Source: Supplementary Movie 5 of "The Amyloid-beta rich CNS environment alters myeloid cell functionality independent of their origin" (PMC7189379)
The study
The authors use 2-photon microscopy through a cranial window in living mice to compare resident microglia with blood-derived myeloid cells that replace them after microglia depletion, in brains with and without amyloid-beta plaques. They measure cell shape, process movement and behaviour after a focal laser injury.

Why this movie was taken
It is one of four laser-lesion films, one per mouse group. This mouse is FracGFP;APP+;TK-: it has amyloid plaques (APPPS1) and keeps its own microglia. Green is GFP in resident microglia (CX3CR1-GFP). Cyan appears to be the Methoxy-X04 channel, which labels amyloid plaques; the lesion is autofluorescent and may also appear in it. The lesion was made in cortex by about 200 mW for 3 s at one point, with imaging right afterwards. Single panel, probably a maximum projection of a stack about 70 µm thick; standard fields are 300 × 300 µm, no scale bar. One frame per minute; the clock runs 00:00 to 00:30 (the legend says 28 minutes).

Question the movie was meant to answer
How do microglia and their processes behave after a focal laser lesion in a plaque-bearing brain?

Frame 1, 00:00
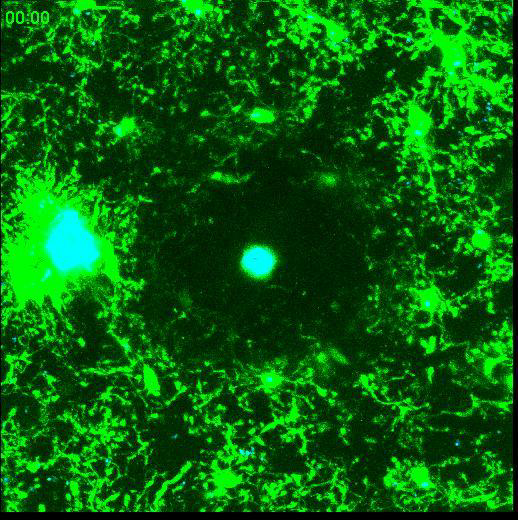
Resident microglia, marked by CX3CR1-GFP, tile this patch of cortex, each soma holding its own territory with finely branched processes. In healthy brain these processes continually extend and retract to sample the tissue. Damaged cells leak ATP, and microglia sense it and its product ADP, largely through P2Y12, steering their processes toward the source while their somata mostly stay put. The burn tests whether microglia living with amyloid can still do this.

The injury has just been made: the compact autofluorescent core, roughly 20 µm across if the field is 300 µm, is the lesion and not a second plaque. No process has reached it, and a zone several tens of micrometres wide around it holds only faint fragments and a few dim cell bodies. The laser probably bleached or damaged GFP-positive processes there, though sparse coverage beforehand can't be excluded.

Beyond that zone, microglia remain branched, with no obvious common orientation toward the wound. About 100 µm away, microglia crowd around a Methoxy-X04-labelled plaque, their processes packed into a dense, bristling fringe. These cells already have a local target, so whether they also answer the burn is an open question. Small Methoxy-channel spots in other somata could be ingested amyloid or autofluorescent lysosomal material.

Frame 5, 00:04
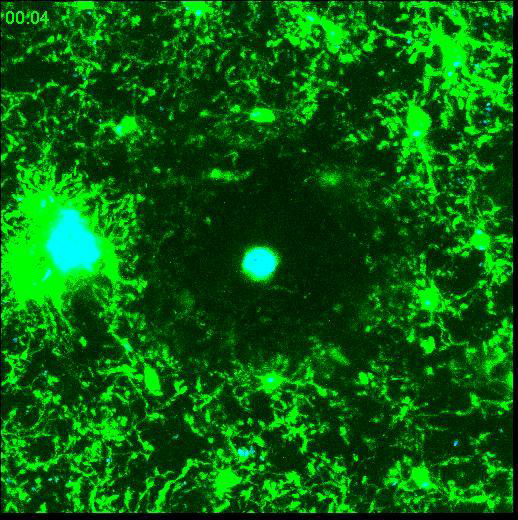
Four minutes on, the microglia are still remodelling locally and have not yet mounted a visible directed response to the burn. Branch tips shift and change shape, and a long curved branch at the edge of the sparse zone no longer appears continuous, having retracted or left the imaged depth. Somata stay in place, the lesion core has not grown, and no consistent front of processes has moved inward. The plaque-associated cells keep their dense fringe, with no clear extension toward the wound.

This doesn't yet mean a failed response. In healthy cortex, processes typically advance about 1–3 µm per minute, so crossing this gap would take tens of minutes, although a directed start might already show by now.

The sparse zone has not refilled. Soluble GFP would probably diffuse from an intact soma back into bleached branches within minutes, so bleaching of branches alone is less likely; whole-cell bleaching, damage or prior sparsity all remain possible. The dim cell bodies there persist.

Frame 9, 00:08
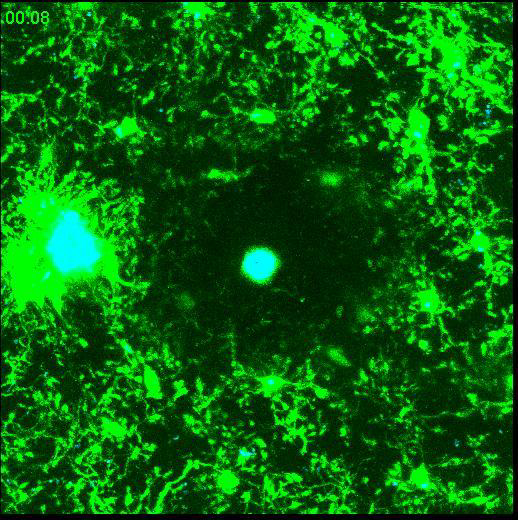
Microglia may be starting to reach toward the burn, but only as isolated thin processes. The clearest comes from the cell just below the lesion: a faint strand on its wound-facing side becomes more distinct over these minutes and now points inward for roughly 20–25 µm, assuming a 300 µm field. A similar, fainter strand lies on the opposite side. Their radial direction fits chemotaxis along an ATP/ADP gradient, probably through P2Y12, though a hint of the lower strand was already present, so brightening or a depth shift could exaggerate its growth.

Elsewhere, remodelling remains local: a long side branch near the plaque loses its thin stem while its bulbous end persists. The plaque-associated cells still hold their fringe; one wound-facing branch looks thicker but advances little.

Dim cell bodies in the sparse zone look slightly clearer. Partial recovery is possible, but so is a focus change. Somata and lesion core stay put, and no process has reached the core.

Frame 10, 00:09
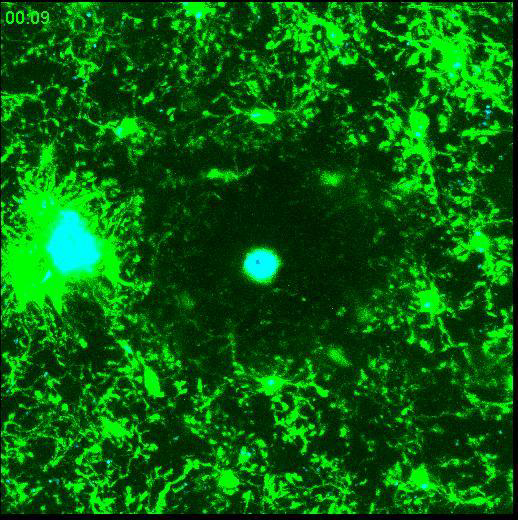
Microglia show no clear advance toward the burn in this minute, which weakens the case that a directed response has begun. The strand from the cell just below the lesion now ends in a brighter, slightly swollen tip, but that tip lies no closer to the core. It may be a growth-cone-like ending that has paused to sample, or a bulb newly caught in the imaged depth. The faint strand on the opposite side is no clearer, so my earlier pairing of the two as a chemotactic response was tentative at best.

The cell above the lesion carries thin branches on both flanks, the plaque-side one ending in a bulb. They were already there a minute or two earlier and run across the direction to the wound, so they are part of this cell's standing arbor and not a new extension.

At the plaque, the wound-facing branch has splayed at its tip with minimal advance, consistent with local actin remodelling. Somata stay put, and the sparse zone remains unfilled.

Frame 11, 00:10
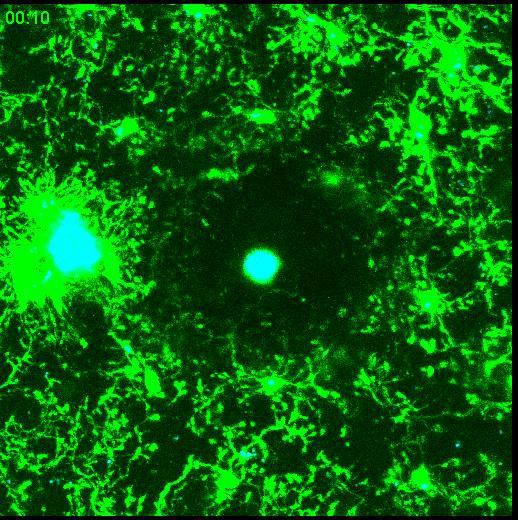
The microglia show no demonstrable directed advance in this minute; most of the apparent remodelling is probably a depth shift. A soma at the edge farthest from the plaque disappears along with its Methoxy-positive spot, and well-formed branches appear around other cells, including some far from the wound. Microglia do not dismantle a cell body or build such arbors within a minute. GFP coverage at the rim of the sparse zone also steps up all at once, so this gain says nothing about chemotaxis. The cell above the lesion keeps its plaque-side branch across the shift, which marks it as a real, stable process.

One dim cell body in the sparse zone, below the lesion, fades abruptly, so the slight clearing I read earlier as possible recovery could itself have been a change of depth.

The strand from the cell just below the lesion keeps its position without advancing, so it too is a stable process. The few faint fragments between it and the core were already present in earlier minutes, so they are not new tips. The plaque-associated cells hold their fringe, and the sparse zone remains largely unfilled.

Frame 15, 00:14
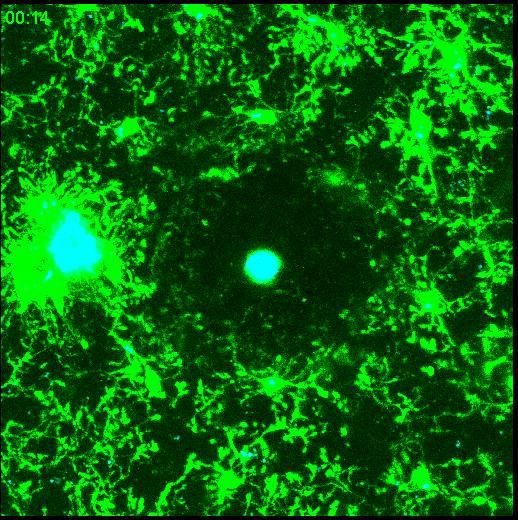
The microglia around the burn may be starting a slow infiltration of the sparse zone, though no dense front of processes is moving yet. Over these four minutes faint, thin GFP fragments gather inside it on the plaque side, and slightly beneath the burn, while the densely populated edge moves only a few micrometres. This gain builds minute by minute after the depth step, so that step alone does not explain it. Published process speeds toward laser damage run from about 0.8 to 2.6 µm per minute (PMC13476746, PMC6513965), enough for roughly 10–35 µm by 14 minutes, so the reaction is late. The strand from the cell below the lesion has not lengthened, and the branches beside the cell above stay in place.

Motility itself persists. On the plaque's wound-facing side, the fine bristles give way to a looser set of thicker, club-ended processes, probably by local actin remodelling. A faint arc beside that fringe grows clearer but runs across the direction to the wound, so it doesn't look like chemotaxis.

Reduced P2Y12 signalling, known in plaque-associated microglia, could contribute to the delay; damage to the nearest cells or a weak ATP gradient could too.

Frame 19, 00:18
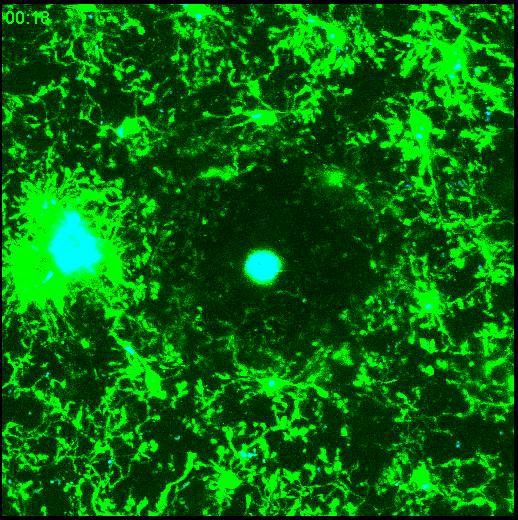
The microglia keep filling the sparse zone slowly, most clearly on the plaque side. There scattered thin tips now reach to about 45–50 µm from the lesion's centre, assuming a 300 µm field, roughly 10 µm further in than four minutes ago, while the dense edge follows by only a few micrometres. That order, sparse tips ahead of bulkier processes, fits exploratory processes pushing in toward a purine source. Gaps far from the burn are also being refilled, however, so part of the gain may be ordinary surveillance or a slow depth change.

The cell below the lesion shows some polarity. Thin, nearly parallel branches on its wound-facing flank become more distinct, but they slant past the core rather than toward it, and its earlier strand hasn't lengthened. Cells on the side opposite the plaque rearrange short branches without an obvious shared direction, so motility is intact while its steering is weak.

The dim soma at the rim below the burn is clearer and brighter. Retained soluble GFP argues against rupture, though the cell may be coming into the imaged depth. The arc beside the plaque fringe breaks up; the fringe itself holds.

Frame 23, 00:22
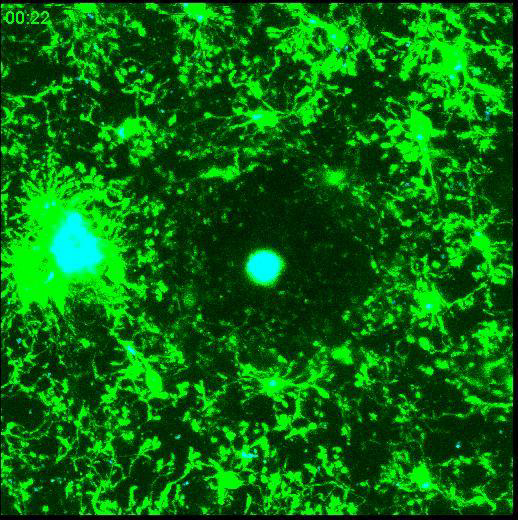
The microglia on the plaque side continue the inward shift. Separate bulbous process endings become steadily more numerous just outside the plaque fringe on its wound-facing side, and this dense edge has moved about 6 µm further in over four minutes, assuming a 300 µm field; finer tips ahead of it now reach about 40 µm from the lesion's centre. At 1–2 µm per minute this is a plausible speed for process extension. In healthy cortex, processes answering a laser burn often carry swollen tips, so slow chemotaxis is a reasonable reading. The fringe itself stays anchored, so these endings may belong to neighbouring cells.

Depth change remains a contributor: the soma that dropped out at 00:10 on the side opposite the plaque comes back into view, while a thick branch far from the wound gradually fades.

The cell below the lesion takes little visible part. Its wound-facing strand breaks into fragments and its slanting branches become less extended, so the polarity I suggested at 00:18 was not sustained, although scattered tips keep accumulating between it and the burn. Somata hold their positions, and no process has reached the core.

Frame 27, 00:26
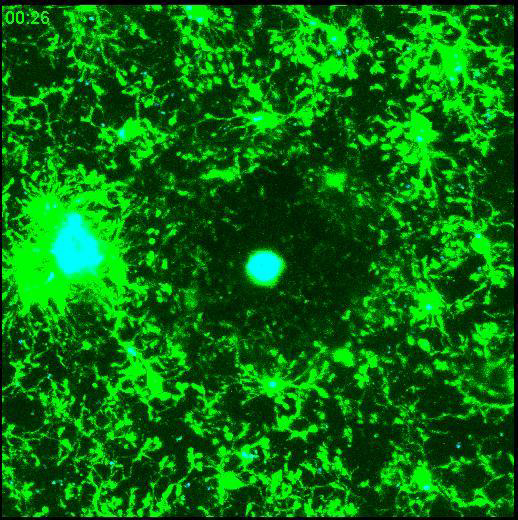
The microglia still have not reached the burn, but the inward filling continues. Between plaque and wound the large bulbous endings mostly hold their places, while finer, granular GFP builds up ahead of them, its leading edge advancing a few more micrometres to roughly 35 µm from the lesion's centre, assuming a 300 µm field. These granules form no traceable branches; they are probably fine process tips whose stems are too thin or lie out of the imaged depth. Because the gain is progressive, a single change of depth would not easily produce it.

The response remains slow: process speeds reported for laser damage, about 0.8–2.6 µm per minute (PMC13476746, PMC6513965), would allow roughly 20–70 µm by now, and the edge on the side opposite the plaque has hardly shifted in these minutes. There, short, club-ended branches bend and reshape around stationary somata. These cells don't touch the plaque, so loss of P2Y12 signalling confined to plaque-associated cells would not explain their weak response; burn damage, a weak ATP/ADP gradient or wider changes in amyloid-bearing cortex remain possible. The dim soma at the rim looks a little more compact, and still retains GFP.

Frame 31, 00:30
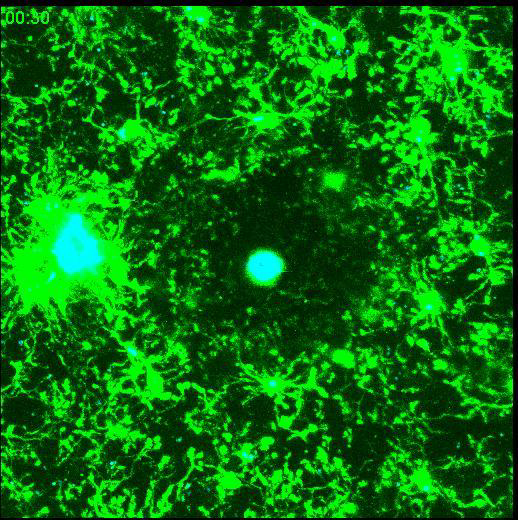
The microglia end the film still infiltrating the sparse zone without closing on the burn. Fine GFP fragments become denser on the plaque side and also beneath the burn, the innermost front lying roughly 30–40 µm from the lesion's centre, assuming a 300 µm field. The granules seen at 00:26 persist, and the edge opposite the plaque now also moves inward, which supports a slow, broad entry of fine tips without thick, aligned processes.

Depth drift still competes with part of this, since a hazy cell body gradually appears on the side opposite the plaque and branches sharpen far from the wound. The large bulbous endings beside the plaque break into smaller pieces, perhaps as they branch. The cell below the lesion thickens its short branches in several directions, so it shows remodelling without steering.

By 30 minutes, no continuous process has reached the core and the microglia have not walled it off; the tissue immediately around it is still almost free of GFP. Motility is preserved but convergence is slow and incomplete; this film alone can't assign that to amyloid.

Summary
Resident microglia hold territories and survey cortex with motile processes; other work shows that ATP/ADP from damaged cells normally steers these processes toward a wound through P2Y12. At 00:00 the burn sits in a GFP-poor zone, while microglia about 110 µm away (assuming a 300 µm field) pack around a Methoxy-labelled plaque. Through 00:09, branches remodel, somata stay put and the zone hardly changes; one wound-facing strand becomes clear by 00:08 but does not lengthen. At 00:10 the imaged depth probably shifts abruptly. From then on, scattered tips fill the zone steadily, most clearly on the plaque side, where the sparse leading edge moves from about 62–68 to 32 µm from the lesion's centre by 00:30, about 1.5–2 µm per minute, with bulbous endings following more slowly. Filling is slower beneath the burn and slight on the other sides. The plaque fringe reshapes but stays anchored. This is probably slow chemotaxis, although gaps far from the burn also refill, so surveillance, depth drift or fluorescence recovery may contribute. No continuous process visibly reaches the core, and microglia do not enclose it.

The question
The movie answers partly. In this plaque-bearing cortex, resident microglia keep motile processes and stationary somata, and their processes appear to enter the wound zone, but late and incompletely. GFP coverage 20–70 µm from the burn rises from about 12% to 36% of the level far away, part of it in the 00:10 depth step. In the study's plaque-free companion film, it rises from about 20% to 78%, the edge is already moving in by 00:04–00:08, and the innermost tips come to within about 20–25 µm of the centre; even there the core is not sealed at 30 minutes, so a missing wall is not in itself a sign of amyloid. A weaker response agrees with other APPPS1 work, in which microglia of 8-month-old plaque-bearing mice answered a laser lesion only sparsely (PMC3620049). One lesion per film cannot show that amyloid causes the difference: burn damage, initial sparsity, display scaling and focus may also differ.

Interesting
First, the zone fills furthest on the side facing the plaque, although plaque-associated microglia might be expected to be least responsive. The fringe itself stays anchored, so the tips may come from neighbouring cells, or simply from the greater supply of processes there. Confidence is moderate in the asymmetry, low in its cause. Burns placed at different distances from plaques, with single cells traced in depth, would test it.

Second, the dim cell bodies at the rim brighten. The one below the burn brightens slowly until 00:09, drops at the 00:10 depth shift, then becomes bright and compact by 00:22–00:30, without a clear arbor; another above the burn brightens too, both more than the far field. They may be injured microglia rounding up, bleached cells recovering GFP, or cells rising into focus. Confidence in the change is moderate, in its cause low. Depth-resolved stacks with a membrane-integrity dye would test it.

Third, several microglia not touching the imaged plaque carry Methoxy-channel spots in their somata throughout. These could be ingested amyloid, suggesting exposure beyond plaque contact, or lysosomal autofluorescence. Confidence in their persistence is fairly high, in their identity low. Unlabelled and plaque-free controls, then amyloid and CD68 staining, would distinguish them.

